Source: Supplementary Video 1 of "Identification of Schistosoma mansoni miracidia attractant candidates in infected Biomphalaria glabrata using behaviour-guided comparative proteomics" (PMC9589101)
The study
The authors collect snail-conditioned water (SCW) from B. glabrata that are uninfected or at several times after exposure to S. mansoni miracidia (the free-swimming larvae that infect snails), test how miracidia behave when it is added, and compare the proteins in the water samples.

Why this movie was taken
It is a representative recording of the negative control, with 2 µL of plain Milli-Q water added instead of SCW. Live miracidia in a small water volume are filmed under a light microscope (camera 15 frames per second), about one minute before and one minute after the addition. The paper says control recordings came from an earlier study that used 200 µL aliquots on petri dishes. Single field of view; no fluorescent marker is described. Some liver particles from the egg preparation may remain. The red spot is not explained in the paper. Playback is at 2× speed; no clock is printed. Scale bar 1 mm, bottom right.

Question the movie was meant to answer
Do the number of miracidia in view, their speed, their turning or the time they stay in view differ before and after adding Milli-Q water?

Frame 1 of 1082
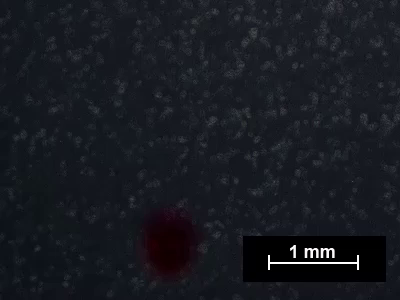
Schistosoma mansoni miracidia are free-swimming larvae, known from other work to be about 150 µm long and covered in ciliated epidermal plates whose beating drives them through water. They do not feed, so stored glycogen gives them only hours to find a snail. Sensory endings, concentrated toward the anterior end, feed a small neural mass that can change swimming speed and turning. In host-conditioned water, miracidia typically turn more and stay in the area, which raises the chance of contact and penetration. Milli-Q water carries no snail molecules, so this control tests whether adding 2 µL of liquid, through flow, mechanical disturbance or slight dilution, is enough to alter that behaviour.

The movie presumably opens in the baseline minute, with the larvae lacking any added host cue. Hundreds of faint, irregular bodies, mostly about 50–100 µm across, are scattered through the water without an obvious gathering point. Most look smaller and less regular than a swimming miracidium, so many are probably residual liver particles, but in this dim frame I cannot securely pick out a larva. Sustained, self-directed movement will separate larvae from passive particles; one still frame says nothing about speed or turning. The red spot is unexplained, and I assign it no biological role.

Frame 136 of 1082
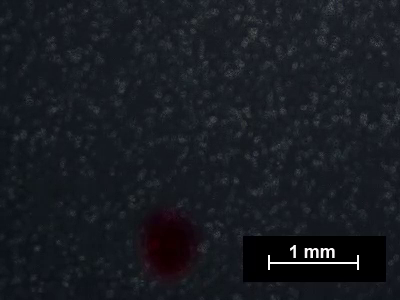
At least two miracidia swim through this patch of water without staying, as expected of larvae searching with no snail signal to hold them. A first larva, a smooth body roughly 200 µm long, enters at the right edge near frame 37. It swims up through the right half at about 1.3 mm/s, bending its course, and leaves at the top near frame 59, after about 2.7 s. After some 4 s with no larva, one crosses the lower left at about 2.7 mm/s and exits at the bottom (frames 101–107). Another enters just above the lower edge, on the far side of the scale bar, at frame 109 and runs up the right side at about 1.8 mm/s. These last two are 2 mm apart within about 0.2 s, too far for one larva. Known swimming speeds average about 2.2–2.4 mm/s [PMC3040701], so even undisturbed larvae vary.

The hundreds of smaller bodies keep their arrangement, so bulk flow is not carrying the larvae; ciliary beating probably drives them. This also strengthens the earlier reading that most of these bodies are passive material. No disturbance marks the water addition, so this still looks like baseline.

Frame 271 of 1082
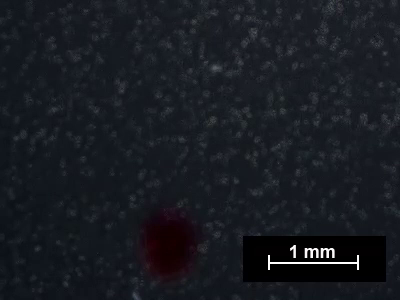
Several miracidia now pass through in quick succession, two at a time in places, and most cross without stopping. At frame 181 two larvae are on crossing courses, one swimming toward the upper left at about 2 mm/s and one entering at the top and leaving on the right at about 2.8 mm/s. At frame 203 two more swim in opposite directions at about 2.5–3 mm/s, both nearly straight. Their visits last only about 1–2 s, and the empty spells around frames 226 and 249 are simply gaps between exits and new entries.

Not every larva cruises. One at frames 229–243 weaves toward the left edge at about 1.5 mm/s. The short, bright larva in the upper centre at frame 271 has come from the right edge since frame 257 at only about 1.2 mm/s on a nearly straight course. It is therefore swimming slowly, and not turning; its compact outline fits less motion blur, although a contracted or tilted body could add to it. A second larva is just entering at the lower edge. The background particles hold their places, so these speed differences belong to the larvae. No water addition is evident, and this natural variation in number and speed matters for the comparison after it.

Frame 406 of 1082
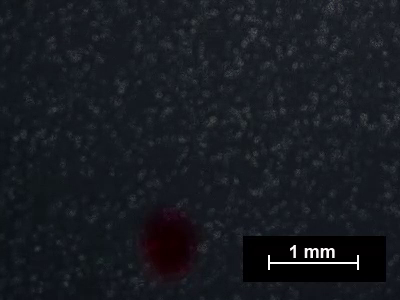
Larval traffic peaks and then thins, through ordinary crossings and not through loss of the larvae. The larva from the lower edge climbs steeply to the upper left at about 2.6 mm/s (frames 271–283), while the slow one finishes its crossing at the left edge by frame 289. Another then enters at the left and swims rightward past the red spot until the scale bar hides it (frames 291–303). By frames 311–313 three larvae are in view at once: one leaving at the bottom left, one descending from the upper left and one at the right edge. The last may be the larva that passed behind the scale bar.

The larva at lower left at frame 293 and the one at the left at frame 316 are different animals, because the first swam away to the right. Their spacing therefore says nothing about slow looping. Two of the left-hand larvae do swim below cruising speed, at about 1.5–1.6 mm/s, and weave on the way, so turning occurs without a snail cue.

Even the quiet end of the interval is not empty. One larva crosses the bottom from right to left (365–377) and another crosses the upper part from left to right (383–397), each at about 2.5–2.7 mm/s; none is present from about frame 399. The surrounding particles stay put, so the larvae swim out under their own power.

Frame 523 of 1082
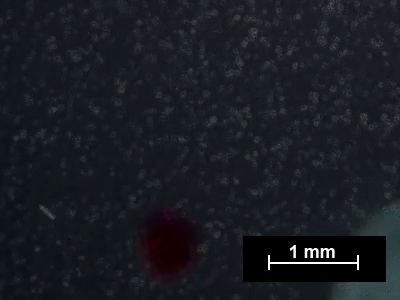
Miracidia return to the patch after a lull of about 4 s (to about frame 435), so the earlier drop to none was not a lasting loss and fits ordinary baseline traffic. One larva enters at the top and swims to the right edge at about 2.9 mm/s (437–445); as it leaves, a second enters at the upper right and descends to the bottom edge at about 2 mm/s. Near frame 484 two are again present: one runs down the left side at about 2.7 mm/s and leaves at the bottom, the other swims leftward past the red spot and leaves at the left. Around frame 511 two more pass close together on the right, one descending and one swimming up toward the upper left, without either being held.

The larva now at lower left entered through the bottom edge only at frame 519, heading up and left at nearly 3 mm/s. It is a new visit, because both larvae near frame 484 had already left.

A pale, out-of-focus object has entered at the lower right corner, probably the pipette tip that will deliver the Milli-Q water, near the expected one-minute mark. The particles have not been displaced, so release is not yet evident. The larva more than 3 mm away cannot yet be read as responding; responses should be judged from here on.

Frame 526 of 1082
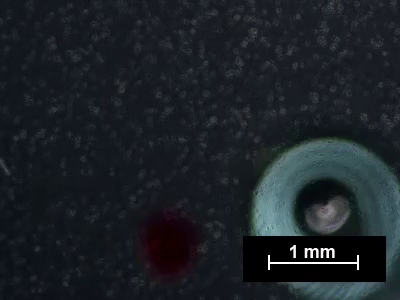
One miracidium is crossing at full cruising speed. The lower-left larva is the same one now at the left edge, about 0.7 mm away. Followed from its entry at the bottom edge at frame 519, it covers about 0.3 mm per frame; at roughly 0.11 s of real time per frame, that is close to 3 mm/s, a little above published averages of about 2.2–2.4 mm/s [PMC3040701]. Its heading swings by only about 10° over the visit, so coordinated ciliary beating is driving it along an almost straight course, not a sharp turn.

The pale object is now clearly a pipette tip, but particles outside it hold their places, so release is still not evident. The larva was already heading away, more than 3 mm off, so this is not evidence of avoidance. The tip hides larvae beneath it, so counts now are unreliable.

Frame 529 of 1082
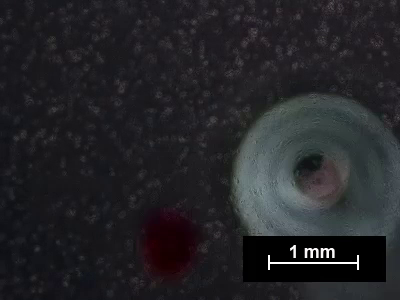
The miracidium that was cruising outward has left the patch. It was already touching the left edge and is then gone, as expected for a larva covering about 0.3 mm per frame. Its exit continues its earlier path, so it is no evidence of a response to the pipette. No other larva is evident in the unobstructed water, which fits the earlier lulls in traffic, although one could be hidden or out of focus.

The pipette tip shifts abruptly, while the particles outside it keep their arrangement. The larvae therefore face no visible bulk flow yet, and release of the Milli-Q water is still not evident. Overall image tone also changes as the tip jumps, so a camera adjustment or a short cut is possible, and I would not time behaviour across that step. The red spot stays visible where the tip overlaps it, so it is more likely a mark or feature in the light path than something floating among the larvae.

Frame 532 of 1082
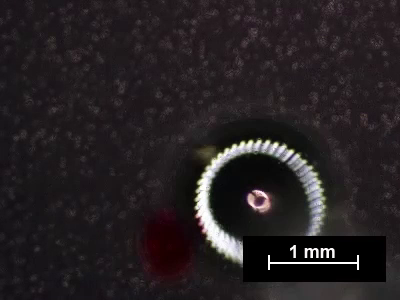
The miracidia are at the threshold of the test: the pipette tip has probably just touched the water or begun delivering its Milli-Q. Over about 0.3 s, its blurred disc becomes a sharp toothed ring with a dark surround. A curved meniscus or hanging drop reflecting the illumination could produce this, but the optics alone do not prove release.

If all 2 µL mixes into 200 µL, the larvae face only about 1% dilution, so any immediate response would more likely be to local flow or vibration than to osmotic change. Particles beyond the dark surround still hold their places, so no strong current is reaching most of the patch.

No larva is evident in the clear water, so this moment shows no response either way. The yellowish smudge beside the ring shifts along with it and is probably part of the tip or a reflection, not a larva. Larvae hidden beneath the tip and its surround cannot be counted.

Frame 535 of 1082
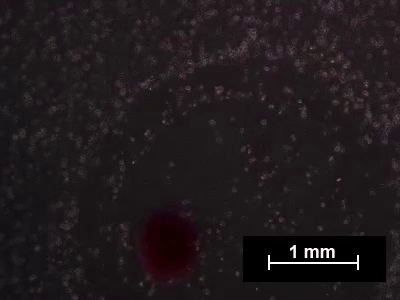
The Milli-Q water has almost certainly been released, so the test of the larvae now begins. The tip is gone, and a patch roughly 3 mm wide around its former position has lost most of its particles, many of which are heaped along an arc up to about 2 mm away. That pattern fits a brief outward push of liquid, although tip withdrawal could have contributed. Particles farther out, especially to the left and top, largely keep their places, so the disturbance was local.

If the frames are continuous, this took about 0.3 s, implying flow of several mm/s, faster than a miracidium swims. A larva caught there would be carried along as well as jolted. My 1% dilution estimate applies only after full mixing; water near the release could briefly be much more dilute.

No larva is evident, and the small bodies within the cleared patch are particle-sized, so no behavioural response can yet be judged.

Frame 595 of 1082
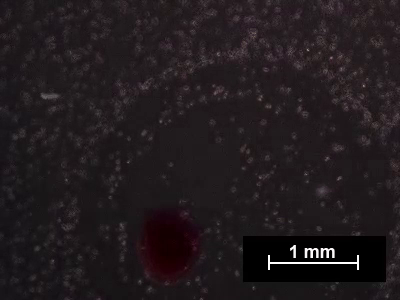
Miracidia are swimming through the patch again within about 0.7 s of the release (from frame 541), so the brief push of liquid has not immobilised them. The first swims in from the arc, bends sharply and runs down through the clearing at about 2.3 mm/s, and another climbs the left side at about 2.4 mm/s (547–561). The displaced particles have nearly stopped by frame 537, so flow has died away and the larvae are propelling themselves.

A third larva behaves differently. Entering at the top at about frame 555, it follows the arc at roughly 1 mm/s, then from frame 571 to 595 it wavers along the right side of the clearing at only about 0.8 mm/s. It swims some 2 mm to gain little more than 1 mm, turning repeatedly while its image changes between compact and blurred. It has been in view for more than 4 s, longer than any baseline visit I can follow. A fourth larva, at the upper left from frame 585, reaches the left edge, turns back inward and is swimming slowly.

One or two larvae are present most of the time, about twice the baseline average, though three at once also occurred in baseline. Slowing and turning near the release point could be a short mechanical or dilution response, or chance: two larvae are too few to decide, and slow individuals also passed earlier.

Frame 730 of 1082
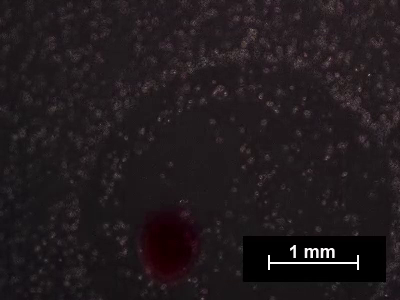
The miracidia leave and go back to passing through, so the lingering just after release does not last. At frame 601 three larvae are in view. The one at upper left works down the left side and exits at the bottom by frame 615, averaging about 1.1 mm/s. The wavering one drifts down until the scale bar hides it near frame 613, after a visit of about 6 s. The third climbs the right edge and leaves. Apart from a glimpse below the scale bar at frame 621, the patch is then empty for about 2 s.

Later larvae cross singly. One enters at the right at frame 637 and swims almost straight across the clearing to the left edge, first slowly and then at up to 2 mm/s (to 667). A short visit cuts the upper left corner (679–685). Another enters at the top and descends obliquely through the clearing to the left edge at about 1.8 mm/s (697–719). The larvae at frames 640 and 663 are thus one animal, while those at 685 and 707 belong to new visits, and neither long crossing involves looping.

Both crossings pass through water that received the release without stopping, so Milli-Q water neither excludes nor holds larvae. The surrounding particles remain nearly still, leaving ciliary swimming to move them.

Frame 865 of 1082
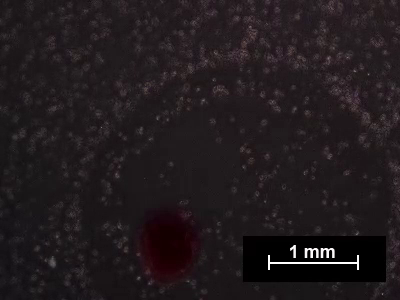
Through about 35 s after the release the miracidia visit only sparsely, as expected if Milli-Q water gives them no host signal that keeps them turning in place. Single larvae climb from the bottom past the red spot to the top (739–751), swim up the right side of the clearing (759–765) and clip the upper left corner (775–779). The larva at frame 797 has come from the bottom left; it skirts the left margin of the clearing and follows the arc to the upper right at about 2.6 mm/s, beyond view after frame 807. Then no larva appears for about 5 s, the longest lull so far, though only slightly longer than the 4 s lulls of baseline, so it is no evidence of repulsion or harm.

The larva now at lower left entered at the left edge at frame 855 and is creeping down that side at about 1.1 mm/s. Its short, compact image goes with slow, wavering swimming, as in some baseline larvae. The frame 797 larva left on the opposite side, so this is a separate visit, although the same animal could have circled round out of sight.

The cleared patch persists because its particles barely move, probably having settled. It records the earlier push and does not show whether the added water has mixed.

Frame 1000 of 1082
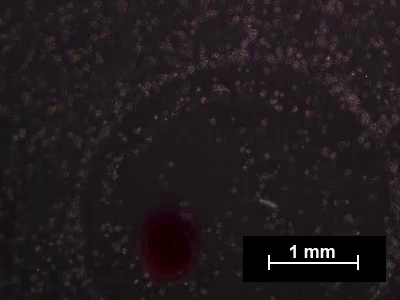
About 50 s after the release, the miracidia still pass through mostly one at a time and at full speed, giving no sign that Milli-Q water makes them gather or linger. The slow lower-left larva swam out at the bottom by about frame 869, so it had not settled or been immobilised. Apart from brief glimpses at the edges, the patch is then empty for nearly 3 s.

Faster crossings follow. One larva climbs from the left edge to the top at about 2.8 mm/s (897–905). The larva right of the clearing at frame 933 had entered at the top left and runs straight on to the lower right at about 2.6 mm/s, leaving near frame 937. It was heading away from the upper edge, so the larva there at frame 955 is another visitor; that one swims straight down through the clearing at about 2.3 mm/s and out at the bottom. Two larvae share the left side at frames 991–993, one leaving downward and one entering. The entering larva is the one now right of the red spot, having crossed the clearing at about 2.5–3 mm/s.

These near-straight courses through the release area, among nearly still particles, resemble baseline cruising. With the gaps between samples followed, no larva turned in place here.

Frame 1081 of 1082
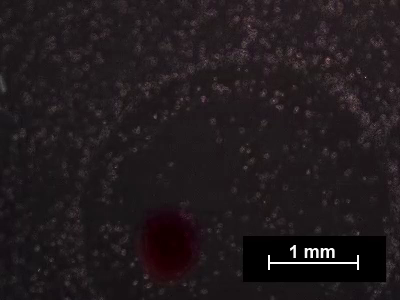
About a minute after the release, the miracidia are still passing through and moving on, as expected when the added water carries no snail molecules to trigger sustained turning. The larva near the red spot continues to the lower right and passes behind the scale bar. It probably reappears at the right edge at frame 1007 and swings upward, reaching the right side at frame 1013. If so, it swam at about 2 mm/s or more round a wide turn, far faster than the straight-line gap suggests. Another then enters at the upper left and swims diagonally down past the red spot to the bottom edge at about 1.8 mm/s (1029–1049). After some 2 s with none, the last enters at the bottom and reaches the left edge at about 2.8 mm/s (1073–1081). These are separate visits, each ending in an exit.

Larval presence averages about 0.6–0.7 in view both before and after the addition, with at most three clear larvae at once in each period. Late visits are as brief as in baseline, and late speeds similar. The push displaced particles lastingly; the larvae showed at most a few seconds of slower, more winding swimming just after it. This supports Milli-Q water as a behaviourally weak control, within the limits of one recording in which the same larvae may return.

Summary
Miracidia swim by beating cilia on their surface plates and search for a snail on limited stored energy. Snail molecules are known to make them turn and linger; Milli-Q water carries none. In the first 58 s or so, usually zero to two and briefly three larvae (frames 311–313) were in view. Most crossed in 1–2 s at about 2–3 mm/s on nearly straight courses, a few wove across at 1.2–1.6 mm/s, and lulls lasted up to about 4 s. The surrounding particles held their places, so the larvae were propelling themselves. The pipette tip appeared at about 58 s, and by about 59 s (frame 535) the release had almost certainly pushed particles into an arc around a clearing. Larvae were swimming again within about 0.7 s. For the next 8 s or so traffic was heavier, and one larva wavered beside the clearing at about 0.8 mm/s during a visit of some 6 s (frames 555–611). Afterwards visits were again mostly single and brief, many running straight through the clearing. The arc and clearing persisted, but larvae neither gathered nor stalled there.

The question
The movie gives a fairly clear answer for this one recording: no lasting change. These values come from larvae followed for at least three samples (23 visits before, 20 after), with real time taken from the two-minute length.

Number: an average of 0.63 larvae in view before and 0.68 after, never more than three clear ones.

Speed: mean about 2.2 mm/s before and 2.0 after, 2.2 once the first 8 s are left out; published averages are about 2.2–2.4 mm/s [PMC3040701].

Time in view: median about 1.6–1.7 s in both periods; the one exceptional visit, about 6 s, came just after release.

Turning: paths were somewhat more winding after the addition (median about 70° against 36° of heading change per second), most strongly in the first 8 s; later visits do not differ clearly from baseline.

The paper's recording with naive snail-conditioned water shows what a response looks like: about one larva at a time before, about fifteen after, crowding around the clearing. Nothing of that kind happens here. Frames 523–533 are unreliable because of the tip, visits may be repeats by the same larvae, and one recording cannot prove no effect.

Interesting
1. The spell of slower, more winding swimming just after release (frames 541–615) could mean that flow, or a brief local dilution, makes miracidia turn. Confidence is low: it rests on about five visits, and similarly slow larvae occurred in baseline. Repeated sham tip insertions and cue-free pulses of varied force, with tracking in a wider field, would test this.

2. Larvae differ or switch between fast, straight cruising at 2–3 mm/s and slow, weaving swimming near 1 mm/s without any snail cue. Confidence is high that both modes occur, since single larvae were followed through them (for example frames 257–289 against 365–397), but low on the cause, which could be age, energy reserve, depth or surface contact. Following individuals for minutes would test whether one larva switches.

3. Larvae cross the patch while the neighbouring particles stay nearly still, and they swim straight through the cleared area. They may swim above a settled layer and be indifferent to it. Confidence is moderate for the separation in depth and for indifference. Side-view imaging and dishes with and without liver particles would test both.

